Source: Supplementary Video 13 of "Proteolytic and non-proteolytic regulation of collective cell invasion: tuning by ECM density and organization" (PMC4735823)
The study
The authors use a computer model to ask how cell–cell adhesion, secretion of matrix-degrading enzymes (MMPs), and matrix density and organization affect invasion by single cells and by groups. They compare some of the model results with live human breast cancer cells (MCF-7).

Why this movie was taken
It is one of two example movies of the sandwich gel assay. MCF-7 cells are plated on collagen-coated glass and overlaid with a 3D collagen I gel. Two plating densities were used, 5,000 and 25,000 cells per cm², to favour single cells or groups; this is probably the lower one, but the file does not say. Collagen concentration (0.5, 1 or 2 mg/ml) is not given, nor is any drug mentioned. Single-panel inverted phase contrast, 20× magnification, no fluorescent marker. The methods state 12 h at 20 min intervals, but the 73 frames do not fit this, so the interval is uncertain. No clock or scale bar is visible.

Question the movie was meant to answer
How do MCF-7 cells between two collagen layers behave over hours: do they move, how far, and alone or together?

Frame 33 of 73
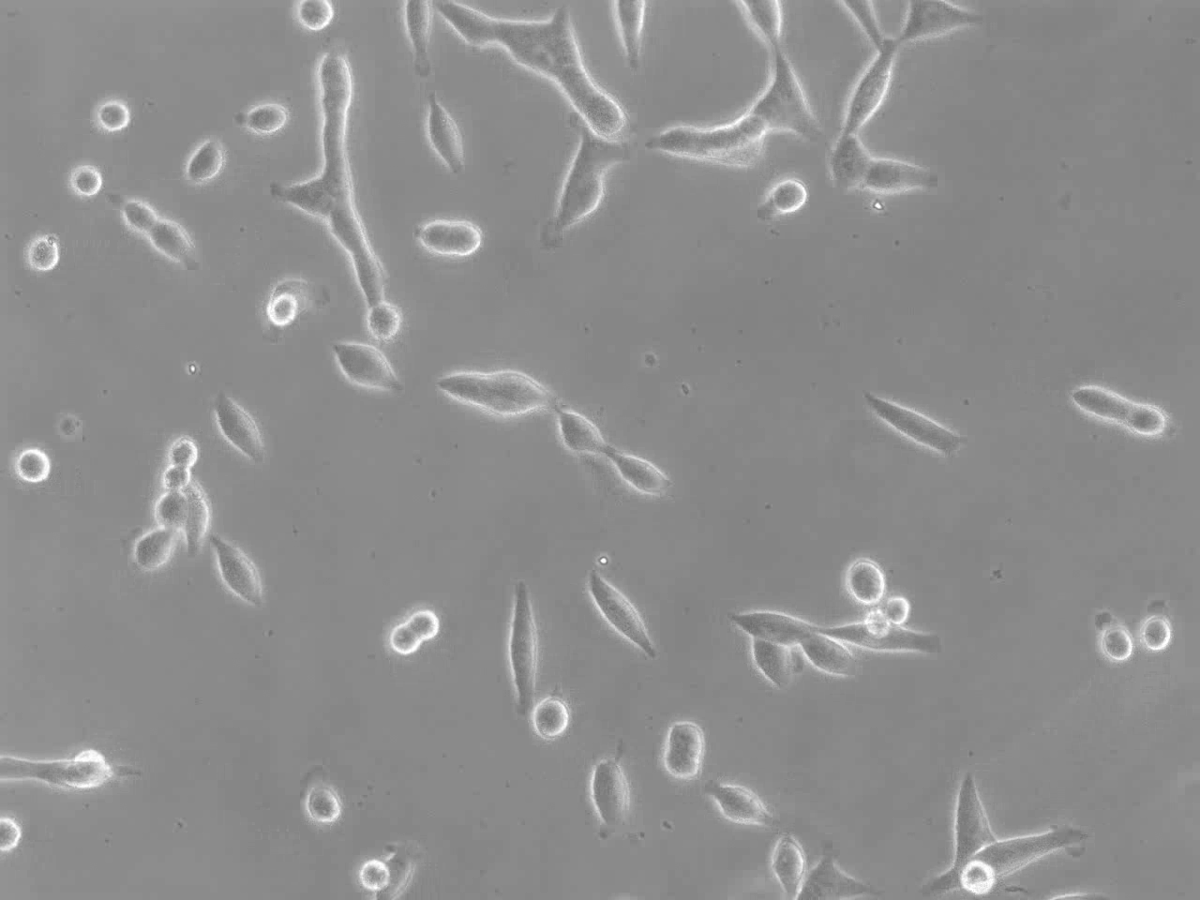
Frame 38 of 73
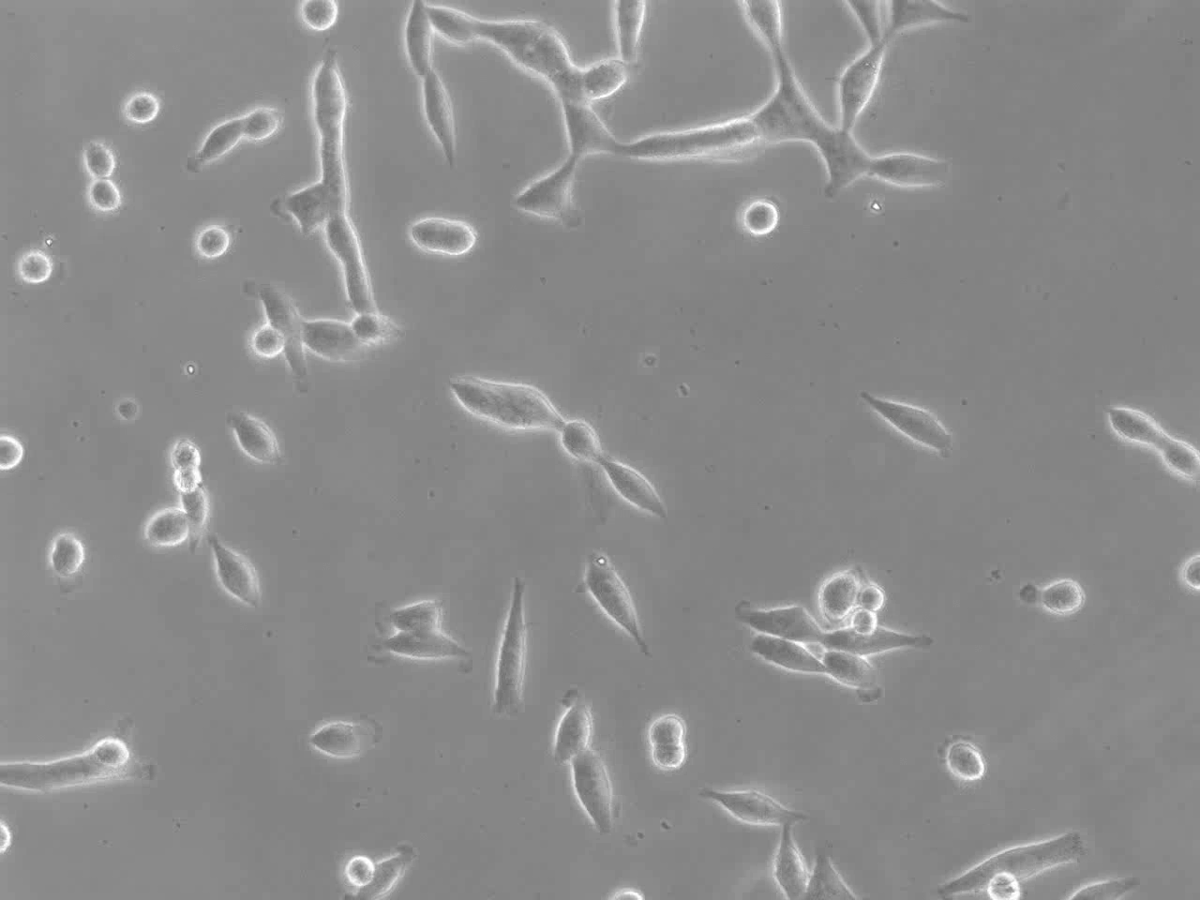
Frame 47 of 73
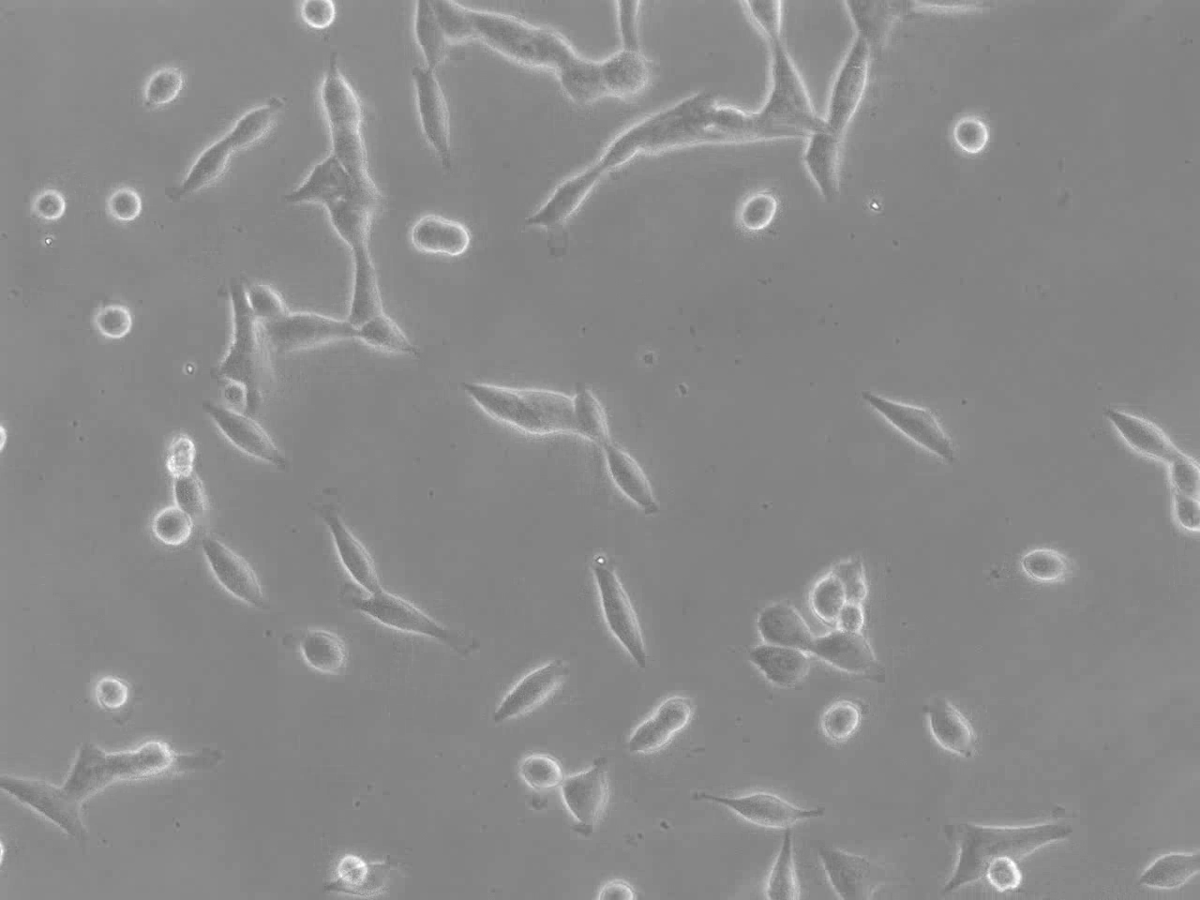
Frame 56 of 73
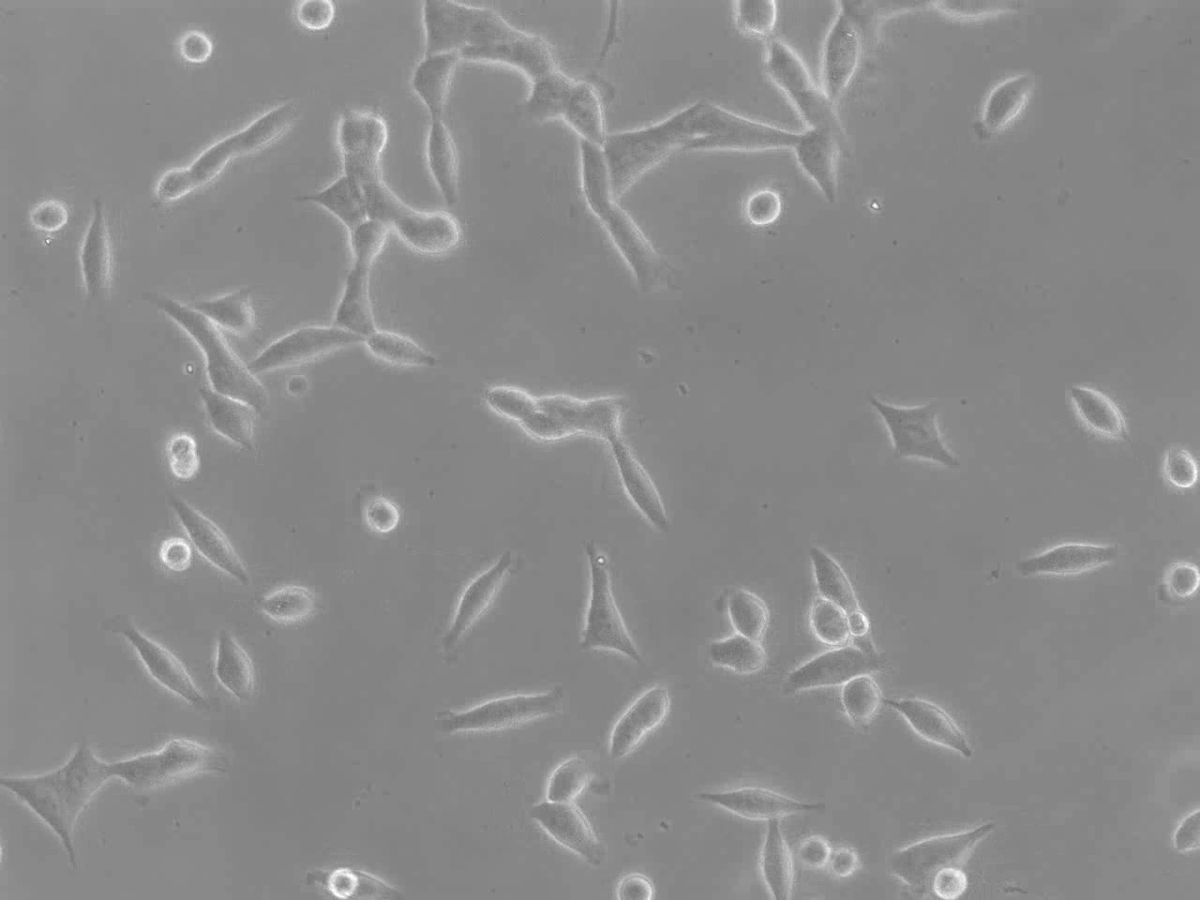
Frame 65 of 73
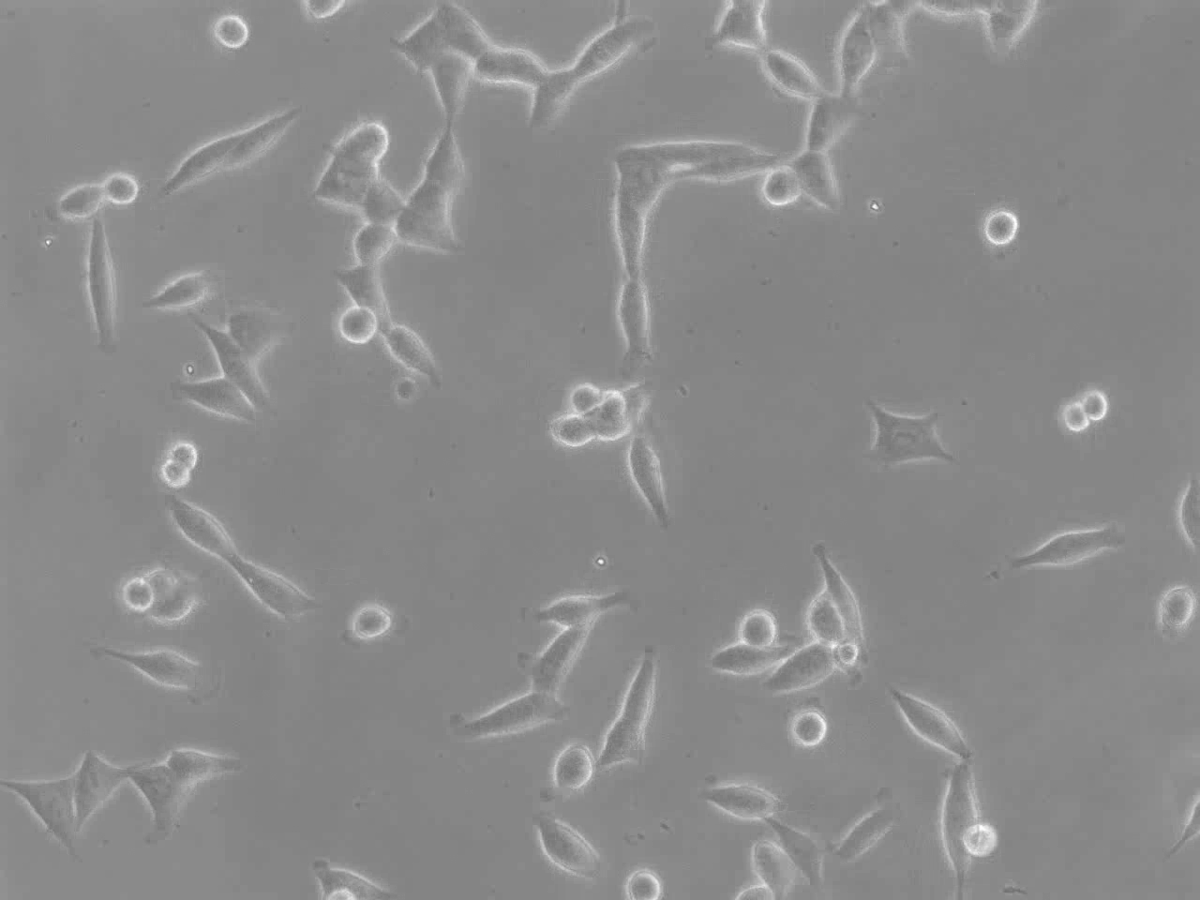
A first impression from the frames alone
A small, dim, halo-free round body crosses the culture, seems to pass through or under a spread cell, and comes out on the far side. Seen: a faint grey disc, clearly smaller than a round cell, lies near the left edge around frames 33-35. It moves in a nearly straight line toward the spread cell in frames 38-44, while the fixed specks stay put. At frames 44-46 it touches that cell. In frames 46-52 a small ring lies inside or over the cell outline. At frame 54 a similar grey disc lies just beyond the group at the same level. It continues in the same direction, lingers near the strand's tip (about frames 62-68) and moves on by frame 73. My notes missed it completely. Established: anucleate cell fragments can crawl in some cell types, and epithelial cells can engulf bodies. Inference: one object crosses under or through the cell (a motile cytoplast, or transient uptake and release). The alternatives are two different objects, with the first engulfed and shrinking as a vacuole, or an out-of-focus cell or vesicle drifting in the thin space between gel and glass. The steady heading with pauses near cells is what makes it worth checking.

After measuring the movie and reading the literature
Small cell-like body slips between two cells
In one breast cancer cell culture, a single round body smaller than a rounded cell travels steadily across the field, is trapped for about ten frames in a closing gap between two cells, and a matching body leaves on the far side.

What cannot be tested comes first: there is no nuclear or actin marker and no depth, so whether this body has a nucleus, drives itself, or lies between, under or over the cells' thin edges is open. There is one body and one passage, in one movie.

MCF-7 cells between a collagen-coated glass and a collagen gel were filmed to follow whole-cell invasion. In Video 13 a smaller dark disc with a weak pale ring enters from the left in frame 31 and can be followed to frame 73. Its ring has about 0.7 times the radius of a rounded cell's and is about seven times fainter, suggesting a small, thin body.

In frames 44-48 it sits in a notch in a spread cell and is carried back with that edge. In 48-51 a spindle-shaped cell closes the notch, leaving a bright triangular pocket whose walls are two cell outlines; this is what looked like a ring inside a cell. The pocket collapses, the body is a small dot at the right corner in 52, nearly lost in 53, and a matching disc is free beyond it in 54. Ring height and radius agree before and after (14.7 and 15.4 grey levels; 10.0 and 10.2 px), though the core is paler afterwards. No other candidate lies nearby, but the template fails at 52-53 and both entry and exit are 40 px jumps. I read it as passage between two cells, or beneath the lip joining them, not through a cell body.

Its path is straighter than a random walk in all three open stretches (p=0.001, 0.012, 0.028), but so are those of 7 of 19 rounded cells, some equally fast. So it moves like a motile cell, not better than one. Those cells share no rightward drift, which speaks against bulk flow, but attached cells are poor tracers and no loose debris is present. No lamella or bleb is resolved. It slows from 22 to 5 px per frame at two contacts (intervals chosen by eye).

The paper does not mention it: Fig. 6, the text read and the supplement treat whole cells only. Video 14 shows no counterpart, a weak negative. Motile nucleus-free bodies of about 10 um, blebbisomes, are known, and MCF-7 cells can take in cells and let some out. This is most likely a single new case of a known kind; what remains new is the intact passage through one closing cell-cell contact. A DNA stain, an actin marker and a z-stack would decide it.

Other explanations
1. Two different objects, the first engulfed: about 10%. For: frame 53 is ambiguous, exit jump 40 px, template fails at 52-53, core paler after. Against: same size in the pocket to 51, seen at the exit corner at 52, matching body beside it at 54, no other candidate, nothing left behind visibly.
2. Uptake and release by one cell: about 10%. For: MCF-7 cells internalise cells and 4 of 13 inner cells exited; pocket is fully ringed at 49-51. Against: the pocket forms open, from two cells.
3. Passive carriage by local flow, or by cells pushing and pulling: about 35%. For: it moves back with the cell edge at 44-48; no loose debris exists to rule out flow; no motile front seen. Against: persistent path with turns, no shared drift in cells. Pure Brownian motion is disfavoured by the persistence.
4. Out-of-focus cell in another plane: about 5%. Against: constant edge sharpness, lies in a fitted notch of the cell edge, slows beside cells.
5. Splice, stage drift or compression: under 2%. Compression blocks surround it, but it is found in every open frame and the fixed speck is stable.

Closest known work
Nearest: PMC12540046 (opened in full; commentary on Jeppesen et al. 2025, the original not opened): blebbisomes, nucleus-free, about 10 um on average, from normal and cancer cells, motile without tether. Same: size range, detached, moves. Different: they bleb visibly, not seen here. Left as new: passage of such a body between two touching cells, which the commentary does not describe.
PMC5624876 (opened by keyword): entosis in MCF-7, 4 of 13 inner cells exited. Same: cell line, in-then-out. Different: whole cells inside one cell, hourly imaging.
PMC10093843 (opened by keyword): melanoma bodies of about 0.5 to over 10 um taken up transcellularly by endothelium. Same: size, entry to a cell layer. Different: uptake, no far-side exit in passages read.
PMC7500557 and PMC12341899 (opened by keyword): cite work that enucleated cells still migrate in 2D. Different: artificial enucleation.
PMC13419584 (abstract only): motile anuclear neutrophil cytoplasts; other cell type.

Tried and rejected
Searched both live movies for more moving bodies with the template: none found; it would miss any touching cells. First rounded-cell tracker (5 tracks) replaced by a looser one (19). 'Faster and straighter than the cells' was tested with non-overlapping windows and per-cell randomisation and dropped: 7 of 19 cells are persistent, some as fast. Looked for a leading lamella or bleb: none resolved. Pixel scale and frame interval could not be fixed, so no physical speeds are given. The original blebbisome paper did not appear in the searches.

